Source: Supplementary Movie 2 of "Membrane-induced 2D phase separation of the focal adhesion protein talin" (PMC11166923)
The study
The authors mix purified recombinant focal adhesion proteins in vitro, without cells, and use microscopy to examine the assemblies that talin forms with its binding partners and the physical properties of those assemblies.

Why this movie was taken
It is a fluorescence recovery after photobleaching (FRAP) experiment, in which a region within one talin2 (Tn2) condensate is bleached with the laser and then followed. The sample contains 2 µM Tn2, 2 µM deregulated vinculin (VnDR, mutated to disrupt its autoinhibition) and 0.25% methyl cellulose as a crowding agent. One condensate is shown in a single panel, in cyan on black. The colour is most likely fluorescently labelled Tn2 (SNAP-647 was used in the companion movie), but the caption does not name the dye. The imaging is probably confocal, as elsewhere in the study. The printed clock runs from 0 to 600 s over 61 frames, about 10 s apart. The exact time of bleaching is not stated. Scale bar 5 µm.

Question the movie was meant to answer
How does fluorescence in the bleached region, and in the rest of the condensate, change over time after bleaching?

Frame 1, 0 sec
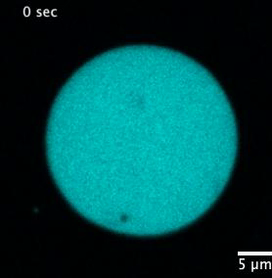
Talin2 and deregulated vinculin have condensed here into a protein-rich phase, with no cell, membrane or actin listed in the mix. In cells, talin binds integrin tails with its head and actin with its rod, and the rod's helical bundles hide several vinculin-binding helices. Full-length talin and vinculin normally fold into autoinhibited forms. VnDR's disrupted autoinhibition should leave its talin-binding head available, so multivalent talin–vinculin contacts probably build the network, with methyl cellulose crowding favouring condensation.

The condensate is about 28 µm across, and its round, smooth outline suggests that surface tension has shaped it, as in a liquid, although a droplet that hardened later could keep this form. The labelled protein, probably Tn2, is strongly enriched over the nearly dark surroundings and spread almost evenly inside. A small dark spot near the edge is probably a pocket of dilute phase or an inclusion that excludes it; a fainter patch in the upper interior is ambiguous. A tiny speck outside may be a much smaller assembly.

No clear bleached region is visible, so this looks like the pre-bleach state. Bleaching will destroy fluorophores, leaving the protein in place, so any refilling will report exchange of labelled molecules, and a lasting dark region would mean they are held in place.

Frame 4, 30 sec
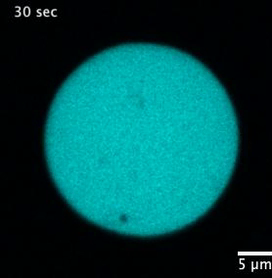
The condensate is still in its unbleached steady state. Labelled protein, probably Tn2, stays evenly distributed at much the same brightness, so 30 s of imaging has caused no obvious photobleaching. This gives a stable baseline for the bleach, but a uniform label cannot show whether molecules are exchanging or fixed, because swapping like for like leaves no trace.

The dark inclusion near the edge stays in place, and the faint interior patch persists with a shifting outline, so it is probably a real, slightly depleted zone or an out-of-focus pocket, rather than noise. Their near-stillness fits a viscous or gel-like talin–vinculin network, though 30 s is too short to tell these apart. The speck outside wanders about a micrometre in 10 s, dims and is gone by 30 s, most likely because it diffused out of the focal plane; nothing shows it fusing. The condensate's outline widens by only about 1%, which a small focus shift could explain as easily as growth.

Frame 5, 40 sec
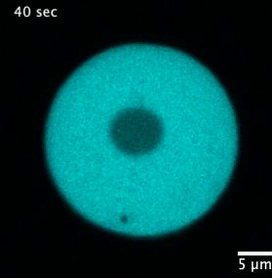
The bleach has now happened, between 30 and 40 s: the laser has destroyed much of the fluorescence in a roughly 7–8 µm disc near the condensate's middle. The labelled protein there, probably Tn2, should still be present but dark. The condensate's outline and the inclusion near its edge have barely changed, so there is no sign that the pulse disrupted or melted the network.

The bleached disc keeps some residual signal, from incomplete bleaching, out-of-focus light, or a little early exchange. Its border is soft over only about a micrometre, and the surrounding protein shows no obvious dimming. Freely mobile protein would have blurred such a border within seconds, so binding or crowding in the dense phase probably slows exchange, although optics could also soften the edge and the exact delay since the pulse is unknown.

The condensate around the disc is a large reservoir of bright molecules, so slow refilling would not simply reflect lack of supply.

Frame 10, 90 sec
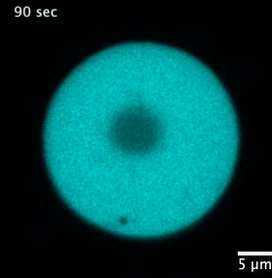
Labelled protein, probably Tn2, is now exchanging slowly across the bleached border: bright molecules move in from the surrounding dense phase while bleached ones move out. Over 50 s the border has softened progressively from about 1.1 to 1.7 µm, and the protein just outside the disc has dimmed slightly, as bleached molecules leaving it should make it do. This edge-inward pattern points to slow diffusion within the condensate.

Spreading of a little under 1 µm in this time suggests an effective diffusion coefficient near 0.01 µm²/s, only an order-of-magnitude guess. That is far slower than a soluble protein of this size, probably because Tn2 is repeatedly caught by VnDR and other contacts in a crowded network. The disc's centre, however, has regained about a tenth of its lost signal, where sideways diffusion this slow should have restored only a few per cent at most. A small component therefore brightens the disc more evenly: perhaps a faster-exchanging fraction, entry from above and below the imaged plane, or fluorophores recovering from a reversible dark state. A small fast, uniform recovery of unknown cause was also reported in other condensates (PMC8580480). It is too early to say whether some of the protein is permanently held.

The rest of the condensate shows no dimming. Its outline has widened by another 1%, from growth or focus drift, and the inclusion has barely moved, so bulk flow is unlikely to be filling the disc.

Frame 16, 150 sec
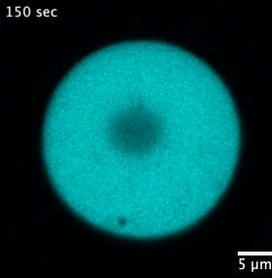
Labelled protein, probably Tn2, keeps exchanging slowly by diffusion through the dense phase. The bleached disc's rim has become more diffuse and its darkest core has shrunk, while its centre has brightened only a little and is still far below the surroundings. The gradual fill, with no sudden step, fits the earlier estimate: at about 0.01 µm²/s, molecules need several minutes to cross the disc's radius of nearly 4 µm, so a dark centre now need not mean permanent trapping. An immobile fraction, perhaps Tn2 held by several VnDR contacts at once, remains possible.

The faint notch on the disc's upper border probably marks the slightly depleted zone seen before bleaching, rather than bleached protein streaming outward. The disc stays centred and roughly round, with no sign of flow carrying protein through it. The surrounding phase still shows no clear dimming, and the outline widens by only about 1%, again compatible with focus drift or slight growth.

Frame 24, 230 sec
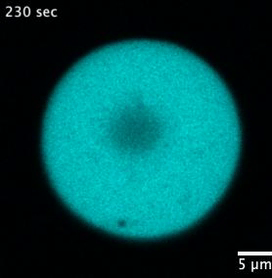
Labelled protein, probably Tn2, continues its slow exchange, but sideways diffusion alone no longer accounts for all of it. Over these 80 s the centre goes from roughly 18% to 29% of its lost signal regained, and the margin grades more gently into the surroundings, from about 2.3 to 2.7 µm wide. Yet the dim halo outside the disc has stopped deepening, and the total deficit in this plane has dropped by about a tenth. If bleached molecules only spread sideways, the halo would keep darkening and the total would hardly change. Some bright molecules are therefore probably arriving from above or below the plane, since the bleach need not span the condensate's full depth, although focus drift could also make the dip look shallower.

About 190–200 s after the bleach the centre is still clearly dark, but at a diffusion coefficient near 0.01 µm²/s that delay does not require permanently trapped Tn2. A plateau later, while the surroundings stay bright, would be better evidence for that.

The faint notch above the disc stays in place, which supports its being a pre-existing depleted zone. The outline widens by under 1% and the edge inclusion shifts by only about 0.3 µm, so neither bulk flow nor growth accounts for the filling. Repeated talin–vinculin binding in the crowded phase remains the likely brake, though viscosity alone could contribute.

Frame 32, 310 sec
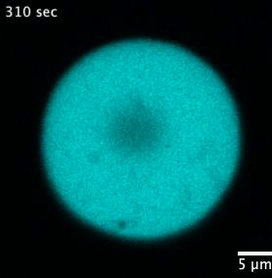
Labelled protein, probably Tn2, keeps exchanging into the bleached zone, with no sign of a plateau yet. The centre rises from about 29% to 38% of its lost signal over these 80 s, about as fast as in the previous interval. The deficit becomes shallower with little further widening: the dip stays about 7.3 µm across at half depth, its margin softens only slightly, and the dim halo around it gets no darker. Bright molecules are thus still reaching the middle without a matching spread of bleached ones through this plane, which favours exchange with protein above and below it, or a binding-limited swap within the disc, alongside sideways diffusion. The dark core still does not demonstrate a trapped fraction.

A faint pocket beside the disc and a tiny dark speck on its other side have become discernible. They are probably small protein-poor inclusions drifting into focus, though new dilute-phase pockets are possible. The edge inclusion fades while moving by less than 0.2 µm, and the condensate's boundary looks softer, so focus is probably drifting and could exaggerate the apparent filling. The outline holds, so bulk flow remains an unlikely source of the recovery.

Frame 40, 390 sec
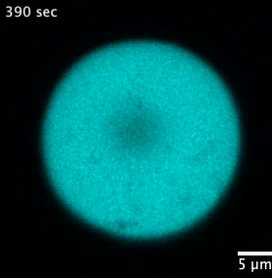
Labelled protein, probably Tn2, is still exchanging, and recovery has not stalled: the centre rises from about 38% to 46% of its lost signal over these 80 s. The dip becomes shallower while keeping nearly the same width, about 7 µm at half depth, and its dim halo lightens slightly, where purely sideways diffusion should have kept darkening it. The deficit is therefore draining out of the imaged plane or being replaced locally, with sideways spreading now a minor part of the visible change. The continuing recovery shows that at least part of the protein is mobile, consistent with talin–vinculin contacts that release and re-form, though their lifetimes cannot be read from this. A visible deficit still does not require trapped Tn2.

The notch resolves at times into a small dark spot on the zone's upper margin, supporting a separate protein-poor pocket. Another pocket toward the condensate's boundary becomes more distinct, while the old edge inclusion loses about half its contrast and the boundary keeps softening. These opposite changes fit a focal plane drifting through the condensate, although new dilute-phase pockets cannot be excluded. Such drift would make the recovered amount uncertain, too.

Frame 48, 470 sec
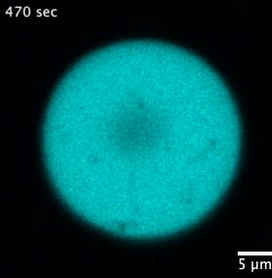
Labelled protein, probably Tn2, is still refilling the bleached zone, more slowly now: the centre gains about 6% of its lost signal over these 80 s, against about 9% in each of the two previous intervals, and passes half recovery. Slowing is expected as exchange flattens the difference between bleached and bright protein, so it does not yet point to a trapped fraction. The dip gets shallower without widening, and its halo lightens slightly. That again argues for supply from outside the imaged plane or local exchange, since sideways spreading alone would make the dip broader.

The protein-poor pocket above the core now stands apart as a small round spot, and others near the bleached zone and toward the condensate's edge are clearer. They sharpen and blur between frames but stay nearly in place, favouring focus changes over new pockets forming. Their near-stillness fits a very viscous or weakly elastic talin–vinculin network, with no sign of bulk flow.

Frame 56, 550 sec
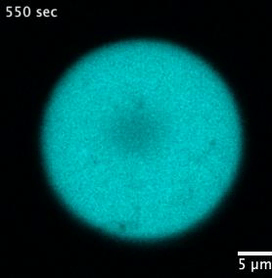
Labelled protein, probably Tn2, continues to exchange, but the gain has shrunk to about 4% of the centre's lost signal over these 80 s, bringing it to roughly 56%. The change is small beside the flicker of single frames but holds as a steady trend across them, so recovery has slowed without reaching a plateau. The bleached zone's core stays plainly darker than the surrounding dense phase, with its width unchanged. Slow mixing on an ever-shallower gradient would look like this, and so would a mobile pool approaching completion while some Tn2 is held by longer-lived VnDR contacts.

The surrounding phase remains bright, so it still holds plenty of unbleached protein, and photobleaching from imaging is not obviously hiding recovery. The pocket above the core flickers in visibility, while another toward the condensate's boundary stays distinct, so the pockets do not all change together. The edge inclusion and outline shift by little more than 0.1 µm. Bulk flow therefore still contributes little to mixing in this very viscous or weakly elastic network.

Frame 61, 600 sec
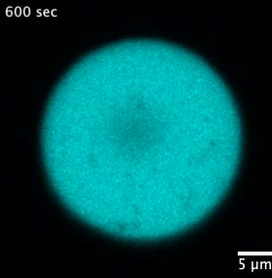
Labelled protein, probably Tn2, is still exchanging as the recording ends: the centre gains another 2–3% of its lost signal over these last 50 s, on the same gentle upward trend. It has regained nearly three fifths of that loss more than nine minutes after the bleach, and the disc as a whole about two thirds. Recovery is incomplete but still rising, so the movie ends too early to separate slow mixing from a small trapped fraction.

Across the whole recording, the bleached disc first softened from its rim inward, then became a shallow dip that kept nearly its original width, about 7.3 µm at half depth, while the rest of the condensate stayed bright. Some molecules therefore rearrange over minutes inside the dense phase, probably as Tn2–VnDR contacts release and re-form. The dip's nearly fixed width shows that sideways diffusion is not the whole story: exchange with protein above and below the plane, local binding exchange or focus drift must contribute. The pockets stay in their places, and the one toward the condensate's boundary has been at its darkest in these last frames. This fits a very viscous or weakly elastic network without bulk flow.

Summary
Talin2 and deregulated vinculin form a dense phase here without cells, probably through multivalent contacts between talin rod sites and the exposed vinculin head, helped by crowding. At 0–30 s the condensate (about 28 µm) holds label, probably Tn2, almost evenly. Between 30 and 40 s the laser darkens a 7–8 µm disc near its middle to about 43% of its former brightness. By 150 s the disc's border has softened from about 1.1 to 2.3 µm and a faint dim halo surrounds it, as slow sideways diffusion near 0.01 µm²/s predicts. After that the dip mainly becomes shallower, at a nearly constant 7.3 µm width, and the halo stops deepening. Recovery slows but is still rising at 600 s, when a shallow dip remains. The round condensate neither breaks nor flows visibly into the disc. At least part of the labelled protein therefore moves over minutes, probably slowed by repeated talin–vinculin binding, crowding or both. An immobile fraction is neither shown nor excluded.

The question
Fluorescence in the bleached region recovers slowly and incompletely. If the displayed brightness is linear, the centre regains about 10% of its lost signal by 90 s, 29% by 230 s, 38% by 310 s, 53% by 470 s and nearly 60% by 600 s; the whole disc regains about two thirds. Over the last 130 s the centre still gains about 4% per 80 s, so there is no plateau and no mobile fraction can be given. The rest of the condensate does not dim, apart from a halo of a few per cent next to the disc. It brightens by about 6% overall, so it remains a large reservoir and imaging photobleaching is not evident. Focus probably drifts, because the boundary softens and the edge inclusion fades, so the recovered amounts are approximate.

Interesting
1. From about 150 s the dip loses depth faster than it spreads: by 600 s the total deficit in the plane has roughly halved, with hardly any widening. Sideways diffusion alone would have kept most of that deficit in a growing halo. Bright protein may be entering from above and below a bleach of limited depth, Tn2 may also swap locally with binding sites, or focus may be leaving the bleached layer. I am moderately confident of the pattern, not of the cause. Z-stacks, varied spot sizes, labelling VnDR separately and weakening vinculin-binding sites would separate them.

2. The edge inclusion creeps about 1.1 µm between 0 and 470 s and fades to a smear. The nearby boundary also moves outward, so the gap closes by only about 0.6 µm. Slow expulsion of dilute phase from a viscous liquid is possible, but focus drift or settling of the condensate is as likely. Confidence is low. Z-stacks and bead tracking would test it.

3. Small protein-poor pockets become clearer late, and one toward the boundary darkens progressively from about 380 s. They could be dilute phase separating out as the network ages, but focus drift is at least as likely. In the companion movie, unbleached Tn2–VnDR condensates also show dark pockets over tens of minutes, so bleaching is not needed for them. Condensates there fuse and round up over minutes, as a viscous liquid would. Volumetric imaging with a dilute-phase tracer would tell whether the pockets are new.

